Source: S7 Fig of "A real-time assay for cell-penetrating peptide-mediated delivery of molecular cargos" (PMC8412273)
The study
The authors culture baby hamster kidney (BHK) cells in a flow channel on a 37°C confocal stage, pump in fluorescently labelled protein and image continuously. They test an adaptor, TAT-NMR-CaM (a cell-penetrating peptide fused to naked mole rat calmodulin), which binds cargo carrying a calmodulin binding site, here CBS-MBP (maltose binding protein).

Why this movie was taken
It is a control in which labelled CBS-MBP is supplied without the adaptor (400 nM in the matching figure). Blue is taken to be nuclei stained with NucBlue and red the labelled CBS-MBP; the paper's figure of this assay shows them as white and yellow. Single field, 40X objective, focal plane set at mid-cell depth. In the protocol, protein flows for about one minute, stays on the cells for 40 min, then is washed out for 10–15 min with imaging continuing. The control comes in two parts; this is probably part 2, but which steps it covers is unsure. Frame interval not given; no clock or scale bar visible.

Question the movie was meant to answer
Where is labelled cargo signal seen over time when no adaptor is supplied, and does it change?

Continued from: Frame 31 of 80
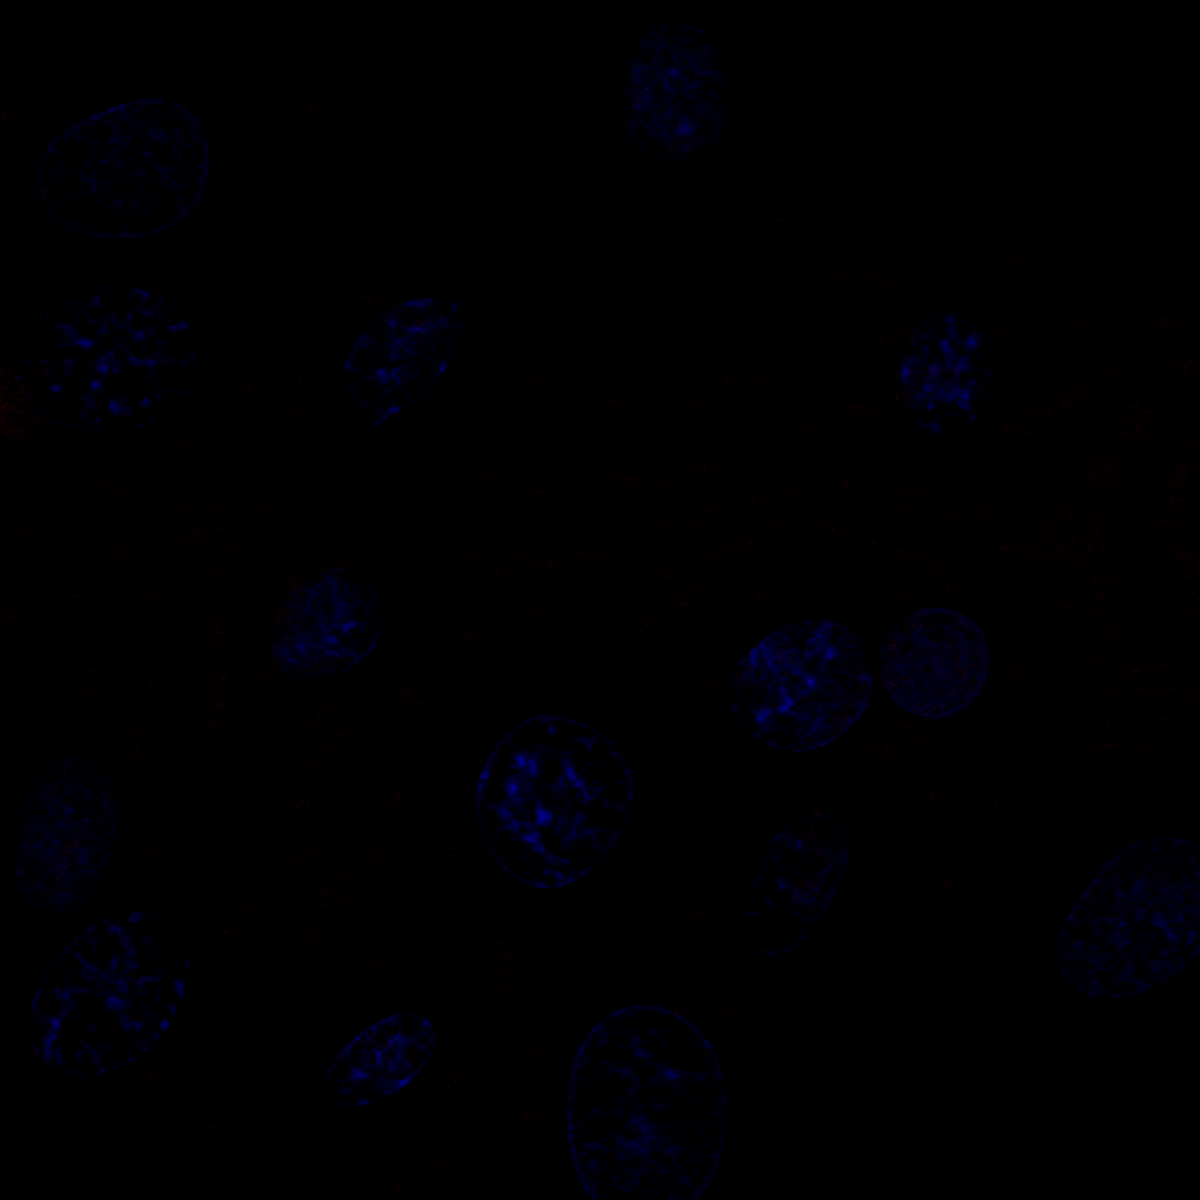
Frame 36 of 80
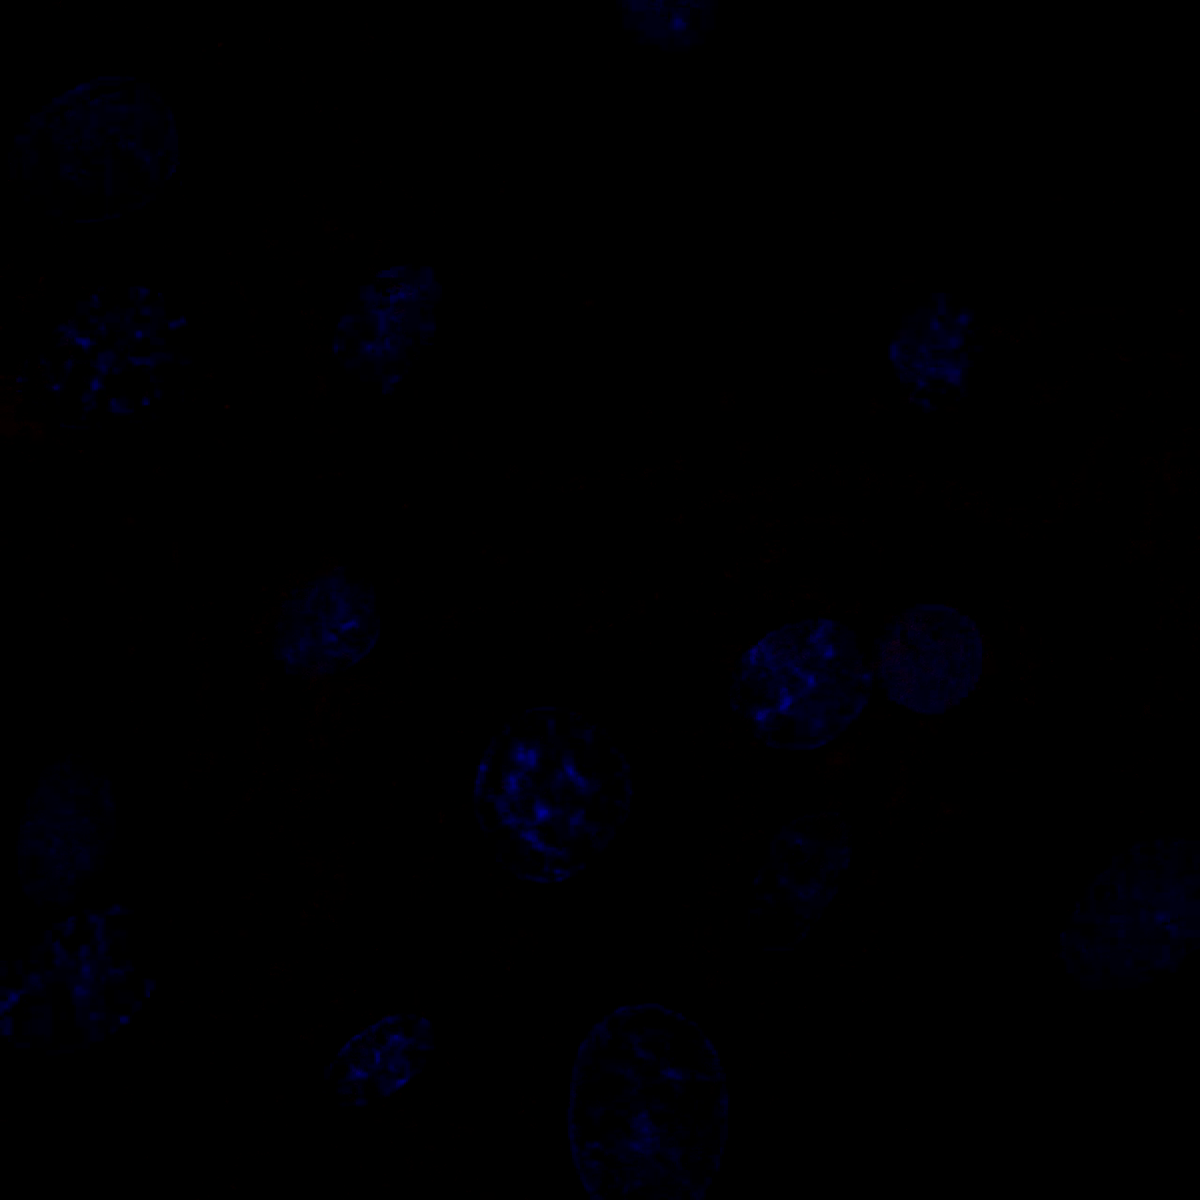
The BHK cells keep crawling and still show no uptake of CBS-MBP. The fastest cell, already moving away from its neighbours, carries its nucleus about one more nuclear width, and about two-thirds of it is now beyond the top of the field. The upper-left, upper-middle and upper-right nuclei move a shorter distance in a broadly similar direction, while the central and bottom nuclei hold still, so stage drift does not explain the motion. The lower-left nucleus shifts toward the field edge and becomes indented, probably as cytoskeletal forces pull it along, although a different optical slice could also change its outline.

Several nuclei dim and lose their sharp rims, more consistent with cells changing height or focus drifting than with chromatin changing, because the central chromatin pattern persists; bleaching may add to it. The round body is smooth again, so calling it an ordinary nucleus remains tentative.

The CBS-MBP trace at the left edge and the faint field-wide haze both weaken, and no new aggregates appear. The cells keep no visible cargo as the background falls, as expected without the adaptor.

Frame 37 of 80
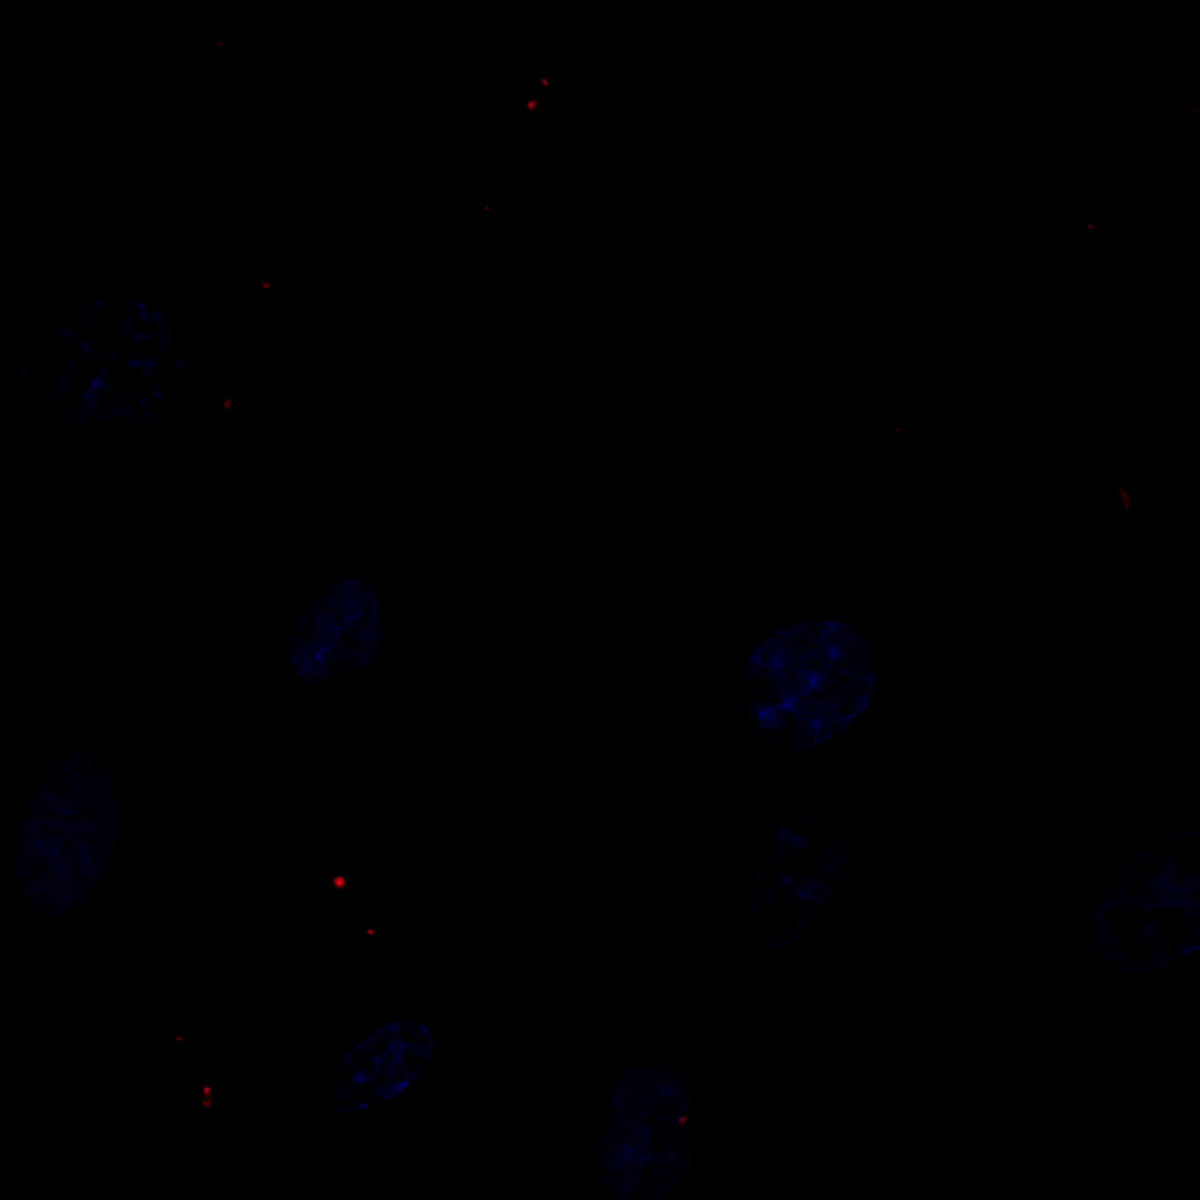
The BHK cells have probably been disturbed by a new round of pumping, with a change in focal height and perhaps a break in the recording. More than a dozen CBS-MBP aggregates return at once, scattered across the field and mostly smaller than the early ones, too abruptly for cells to have produced them. Fresh protein or flow that resuspended old aggregates could explain this, as could focus moving into a layer where they float. The last option means the loss I attributed to washout could also have been partly a focus effect.

About half the nuclei vanish, including the large central one and the round body, while most of the rest stay nearly in place. The fast-moving cell's nucleus was already mostly out of view and may simply have crawled away, but crawling cannot remove the central nucleus, which had been still. The bottom nucleus loses its rim and shows a narrower profile, so a different optical slice is likely; some cells may also have detached, which this frame cannot exclude.

One aggregate overlaps the edge of the bottom nucleus, but it could lie above it. No diffuse CBS-MBP appears in the remaining nuclei.

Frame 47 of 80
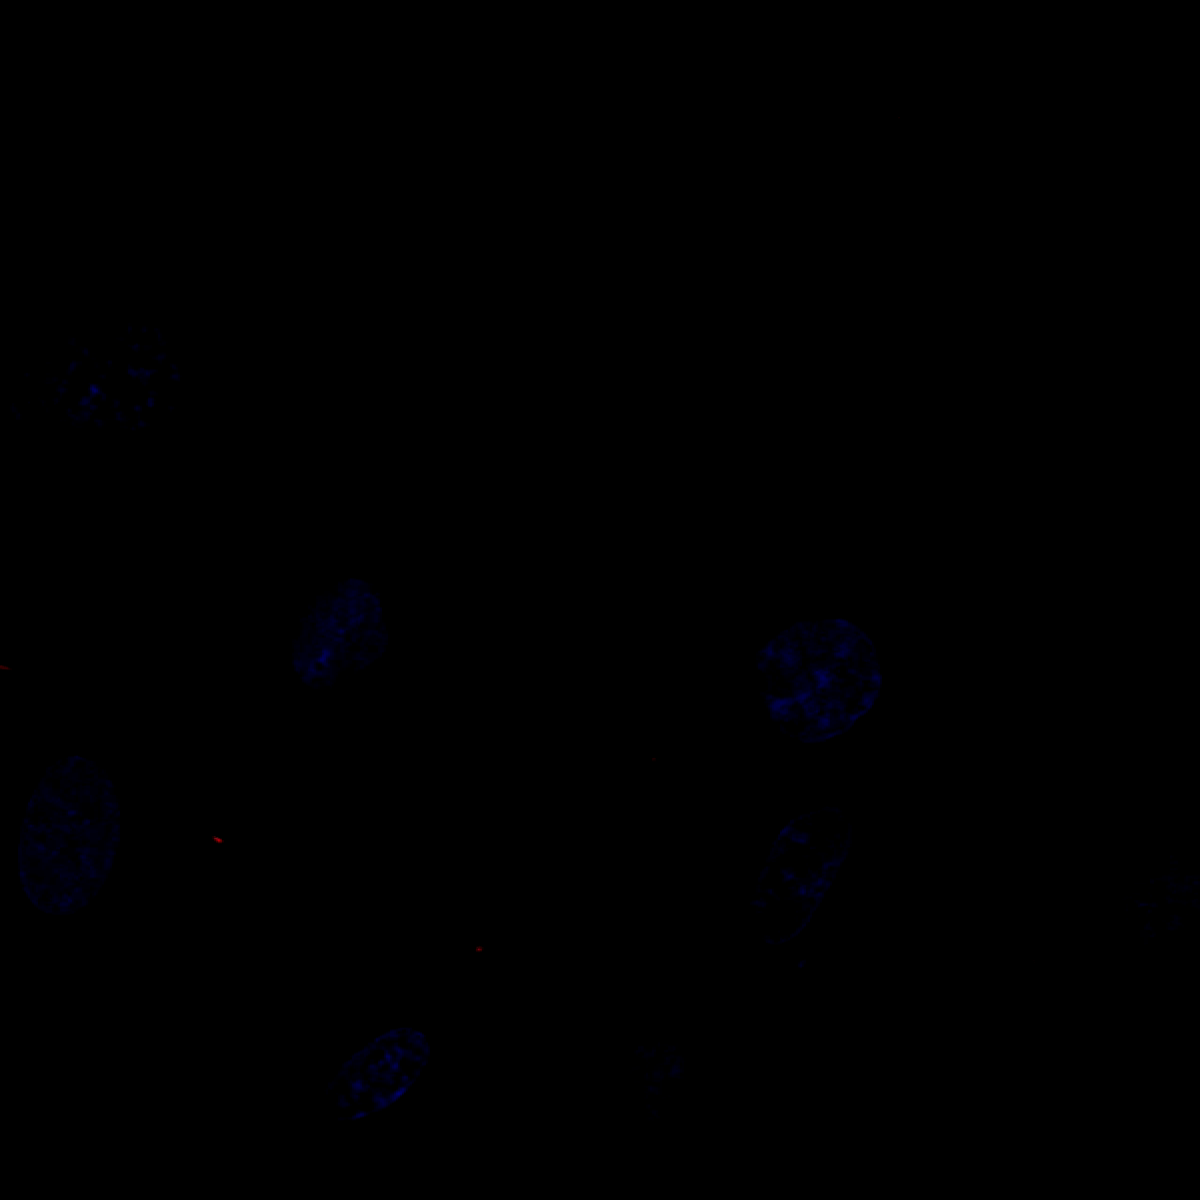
The BHK cells still do not capture CBS-MBP for long, even with aggregates repeatedly passing over them. Almost all the clumps occupy new places in each distinct image, some drawn into nearly level streaks, so the medium is still carrying them. One bright clump near the top stays put for two successive images and then goes, a brief pause or loose attachment rather than retention. The one touching the bottom nucleus left early, so it was probably passing above or only loosely attached. The number of clumps held at roughly fifteen to twenty, then fell abruptly to a few small ones now, which may be the start of clearance.

The bottom and lower-right nuclei fade in place, the bottom one shrinking to a smaller profile, until only a few chromatin foci remain, while the mid-left and small lower nuclei keep nearly their full brightness. Bleaching would dim them all, so the focal plane is probably drifting relative to cells of different heights, or the cells are changing shape. The left-edge nucleus gains a clearer rim, but part of that is video compression easing after the abrupt change. The nuclei lost earlier do not return, leaving detachment possible. The remaining nuclei show no condensation or fragmentation, and no diffuse CBS-MBP appears in or around them.

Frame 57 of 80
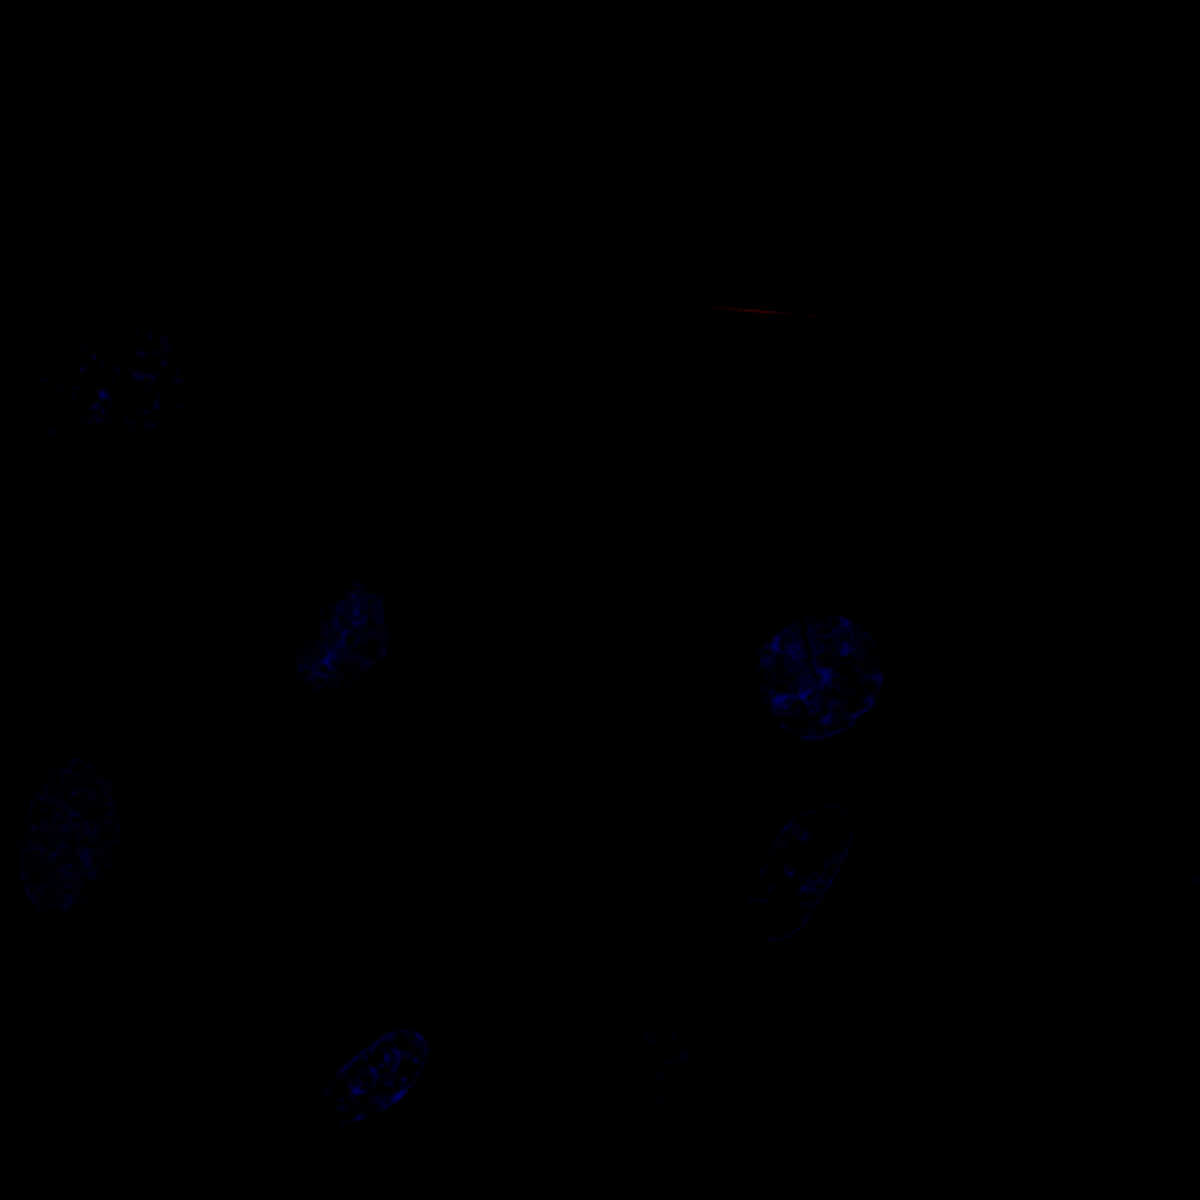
The BHK cells still take up no visible CBS-MBP, and the supply of suspended aggregates is now thinning. Only zero to two clear clumps appear at a time, compared with about a dozen when they returned, and none stays in place. This strengthens the idea that clearance had begun, through washout, settling or dilution. The medium has not become completely still or clean: two bright clumps appear briefly between the cells, and the last particle is drawn into a long, nearly level streak.

The cells are quieter than during the earlier crawling phase. Most nuclei hold their positions, and the upper-left one shifts by less than a tenth of its width, though without a clock I cannot say their crawling slowed. The left-edge nucleus loses part of the rim it had gained while the nucleus just below the right-central one shows a more complete outline; the lower-right one all but disappears. Changing focus or cell height therefore remains likelier than damage. No diffuse CBS-MBP appears in or around the nuclei, so passing aggregates leave no detectable deposit.

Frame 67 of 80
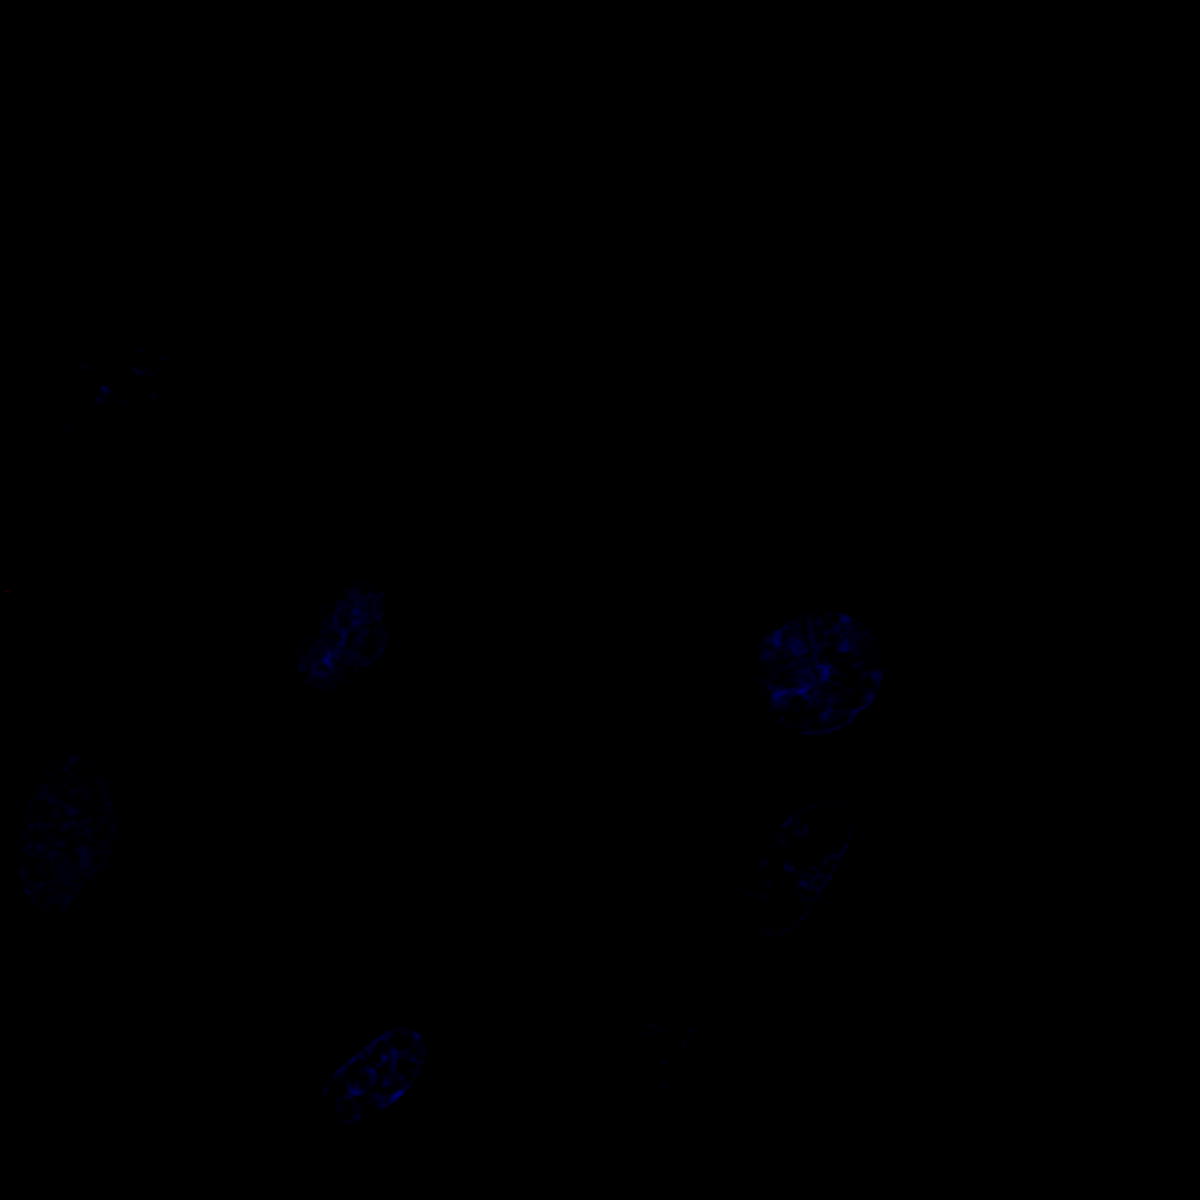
The BHK cells are left with no detectable CBS-MBP on or in them as suspended aggregates become rare. One bright, elongated clump with a fainter companion, and then a small one, pass through, each seen only once; the later images show no clear clump, only an occasional barely visible speck. This supports the clearance suggested earlier, although washout, settling and dilution still cannot be told apart. No signal stays where cells lie, so these cells show no lasting capture of cargo without the adaptor. Slow fluid-phase endocytosis could still carry in small amounts of CBS-MBP too dim to see here, or held outside this optical slice.

The cells are nearly stationary, and the clearest nuclei keep their shapes and chromatin patterns. The upper-left nucleus fades in place, mostly early, until only a few chromatin foci remain, and the faint one near the bottom is almost gone. The right-central nucleus stays comparatively bright, so uneven focus or changing cell height probably explains this better than bleaching alone or chromatin damage.

